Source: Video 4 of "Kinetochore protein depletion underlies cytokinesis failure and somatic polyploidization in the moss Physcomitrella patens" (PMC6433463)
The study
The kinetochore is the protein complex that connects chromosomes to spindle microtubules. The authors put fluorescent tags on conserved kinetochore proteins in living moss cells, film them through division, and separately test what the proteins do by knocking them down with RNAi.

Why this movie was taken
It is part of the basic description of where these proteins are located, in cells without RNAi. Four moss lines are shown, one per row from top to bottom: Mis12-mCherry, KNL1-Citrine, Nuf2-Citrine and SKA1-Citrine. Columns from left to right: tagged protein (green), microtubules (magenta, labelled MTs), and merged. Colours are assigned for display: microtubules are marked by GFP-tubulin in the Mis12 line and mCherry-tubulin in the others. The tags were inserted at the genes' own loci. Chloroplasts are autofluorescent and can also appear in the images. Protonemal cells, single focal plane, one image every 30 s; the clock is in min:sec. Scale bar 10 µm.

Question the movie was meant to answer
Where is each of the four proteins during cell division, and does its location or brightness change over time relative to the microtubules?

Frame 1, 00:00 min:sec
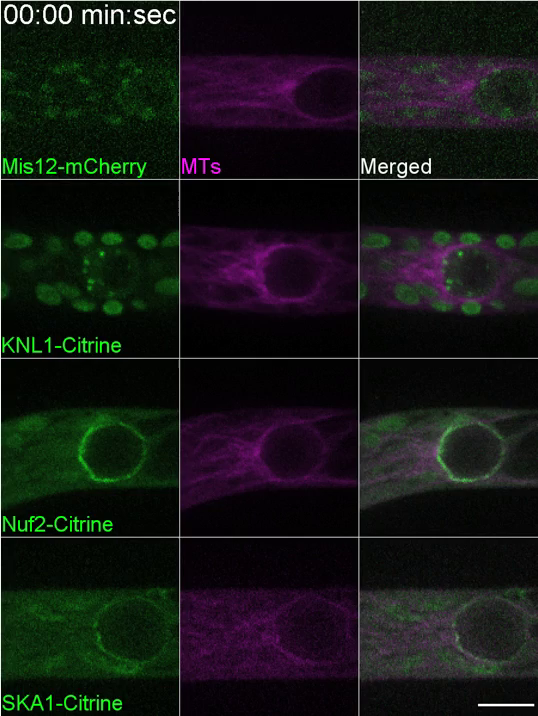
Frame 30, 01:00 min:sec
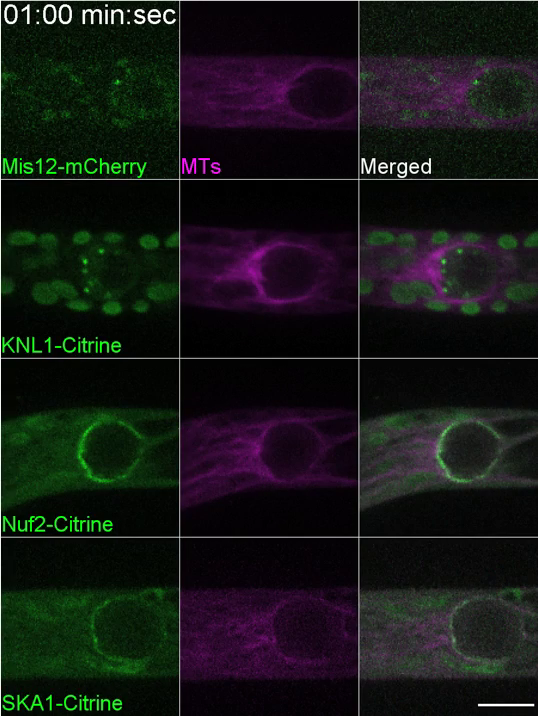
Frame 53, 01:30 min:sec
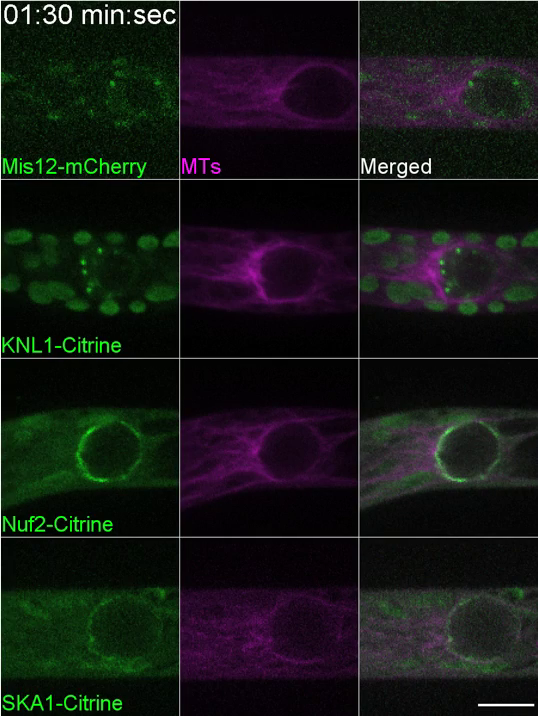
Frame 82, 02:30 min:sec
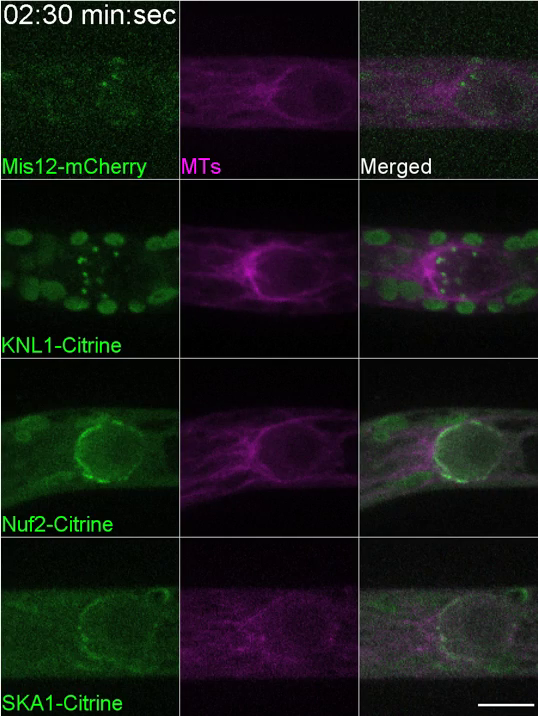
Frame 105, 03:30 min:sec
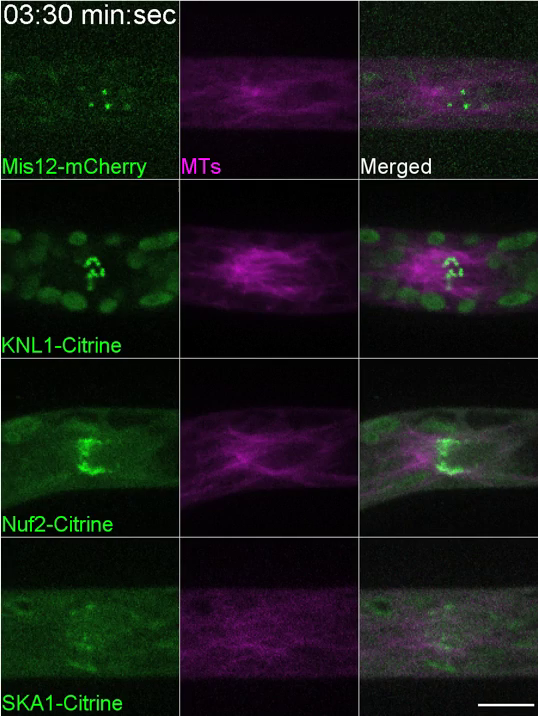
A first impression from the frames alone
Nuf2 coats the closed prophase nucleus, and the rim then gives way to a brighter kinetochore-like bracket. Seen: before envelope breakdown Nuf2 forms a nearly complete rim around a nucleus that excludes it, thickest on the microtubule-rich side. After breakdown at 02:30 the rim beads. It is lost from the far side by 03:00, becomes a bracket by 03:30 and a midzone bar by 04:00, with more signal than the earlier rim. Known: Nuf2 belongs to the microtubule-binding Ndc80 complex, and exclusion from the interphase nucleus is reported for this complex in some other systems. Inference: the rim could be an envelope-bound store handed directly to kinetochores that sit at the nuclear edge, or Nuf2 on perinuclear microtubules. A rim this continuous does not closely follow the uneven tubulin, which slightly favours an envelope or ER component. SKA1 has a weaker version, so perinuclear docking may be shared by outer kinetochore proteins.

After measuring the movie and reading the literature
Kinetochore protein Nuf2 coats the nucleus before division
In one filmed moss cell about to divide, the chromosome-attachment protein Nuf2 is kept out of the nucleus and coats its surface; when the nuclear barrier fails, the coat gives way to a bracket at the forming spindle, but the movie cannot show what holds the coat or whether its material ends up on chromosomes.

What the movie cannot settle comes first. Whether the Nuf2 coat hangs on membrane or microtubules, and whether it feeds kinetochores, needs an envelope marker, oryzalin, photoconversion and 3D totals; none exists here for Nuf2. The evidence is one filmed Nuf2 cell, and the published Nuf2 series may be a second cell or the same one re-oriented.

What is seen is clear. A kinetochore needs its outer, microtubule-gripping parts only when chromosomes meet the spindle, and in this cell Nuf2 waits outside the nucleus. At 5 of 5 time points before breakdown the interior is about half the cytoplasm, while the rim is 2.5-3 times cytoplasm on the microtubule-rich side and 1.5 times on the far side. At 02:30 Nuf2 and tubulin enter together. The far rim is gone by 03:00; a C forms by 03:30 and a bar by 04:00. Two corrections to the first reader: beading is visible before breakdown, and the added brightness is brief. The bracket outshines the rim in 12 of 12 analysis settings, but by anything from 1.3 to 3.3 times, and later falls to 0.5-0.8 of the rim in all but one. A shell collapsing into one plane could do this without new protein.

The rim is not tubulin bleed-through: KNL1, with as strong a tubulin rim, scores 1.00 against 1.73 for Nuf2, and 0 of 5 Video 1 rows shows one.

On the anchor, the reader's remark that the rim does not follow tubulin is half right. Raw correlation is near 0.8 because both are stronger on one side. Without that gradient, Nuf2 beats a matched null at 0 of 5 time points and SKA1 at 5 of 5. When tubulin is read exactly at the Nuf2 peak, however, Nuf2 is weakly positive throughout and beats the null once. I therefore call it even between membrane and specialised microtubules. The published interphase Nuf2 cell lacks a rim, so something changes by prophase.

The handover idea is plausible: in a separate cell, KNL1-bearing kinetochores already lie at the nuclear edge. Cytoplasmic Nuf2 is an equally available supply.

The paper already pictures this. Supplement 6 shows the Nuf2 rim and bracket, with related single-cell examples for Ndc80, Spc25, SKA1 and SKA2, and supplement 7 BubR1. Its Discussion gives gradual kinetochore accumulation after breakdown but, in the passages read, no account of the rim. The nearest other paper opened finds outer kinetochore puncta by ER and nuclear envelope in worm oocytes. The finding is real, already shown by the authors, and open only in mechanism.

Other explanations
1. Microtubule-bound rim (48%). For: shared one-sidedness, weak positive residual at the peak, Ndc80 and SKA bind microtubules (established knowledge). Against: no clear fine match, cytoplasmic bundles not visibly coated, no rim on the published interphase nucleus despite tubulin there.
2. Envelope, ER or pore docking (42%). For: thin continuous rim, residual independence from tubulin in the first form of the test. Against: side bias matches microtubules; no membrane marker; tubulin peak only 1-1.5 px (~0.2 µm) outside Nuf2 on the left, below resolution.
3. Exclusion plus crowded cytoplasm (<4%). Against: rim ~2x just-outside; KNL1 1.00. For: none beyond the shared gradient.
4. Tubulin bleed-through (<2%). Against: KNL1 and Video 1 tubulin rims without green rims.
5. Tag artefact (~5%). Against: several related subunits pictured alike. For: all carry Citrine at the C-terminus.
6. Brightness rise is geometry or focus (~50% as main cause). A spherical coat cut as one ring becomes compact, so one plane can brighten without new protein. SKA1 also peaks at 04:00, falls by 06:30, then partly recovers (15.8, 2.3, 12.1 x1000), so plane and plate position matter.

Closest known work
Nearest: PMC6433463 (opened; source). Same protein, rim and bracket pictured. Left as new: only the measurements here (rim contrast, timing with tubulin entry, tubulin covariation, transient in-plane maximum).
Nearest other paper: PMC13245919 (opened at matching passages). C. elegans oocytes: KNL-1 and CZW-1 puncta lie by ER and nuclear envelope just before breakdown, and depletion of the Nuf2 homologue HIM-10 reduces growth of these elements. Differs: animal meiosis, linear elements, not a rim giving way to a spindle bracket.
PMC2728542 (opened at matching passages): Arabidopsis BUBR1, BUB3.1, MAD2 in tobacco cells; relocate at breakdown, no prophase rim in the passages read. Checkpoint proteins, not Ndc80 complex.
PMC9072379 (opened at matching passages): moss TPX2 on the prophase microtubule cap; same layer, not a kinetochore protein.
PMC3352094 (abstract only): Drosophila Spc105/KNL1 excluded from the interphase nucleus.
Shin 2018 and Du & Dawe 2007: not opened; known only as cited by the source.

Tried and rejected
Raw Nuf2-tubulin correlation (0.8) as proof of microtubule binding: mostly a shared gradient. My first correlation report compared two filters with one null; rerun with matched nulls. With slow variation removed more strictly, Nuf2 stays at 0 of 5 in both versions, and SKA1 passes in 3-4 of 5 (first version) and 2 of 5 (peak-sampled). Radial peak offset: below resolution. In-plane sum as total Nuf2: confounded by geometry, focus and background choice. Maximum-based rim measure: did not exclude KNL1; replaced by median. Bleaching as cause of the later Nuf2 fall: Mis12 stays high, but its fluorophore differs; KNL1 fluctuates and chloroplasts contaminate it, so not excluded. Ten literature searches found no direct match.

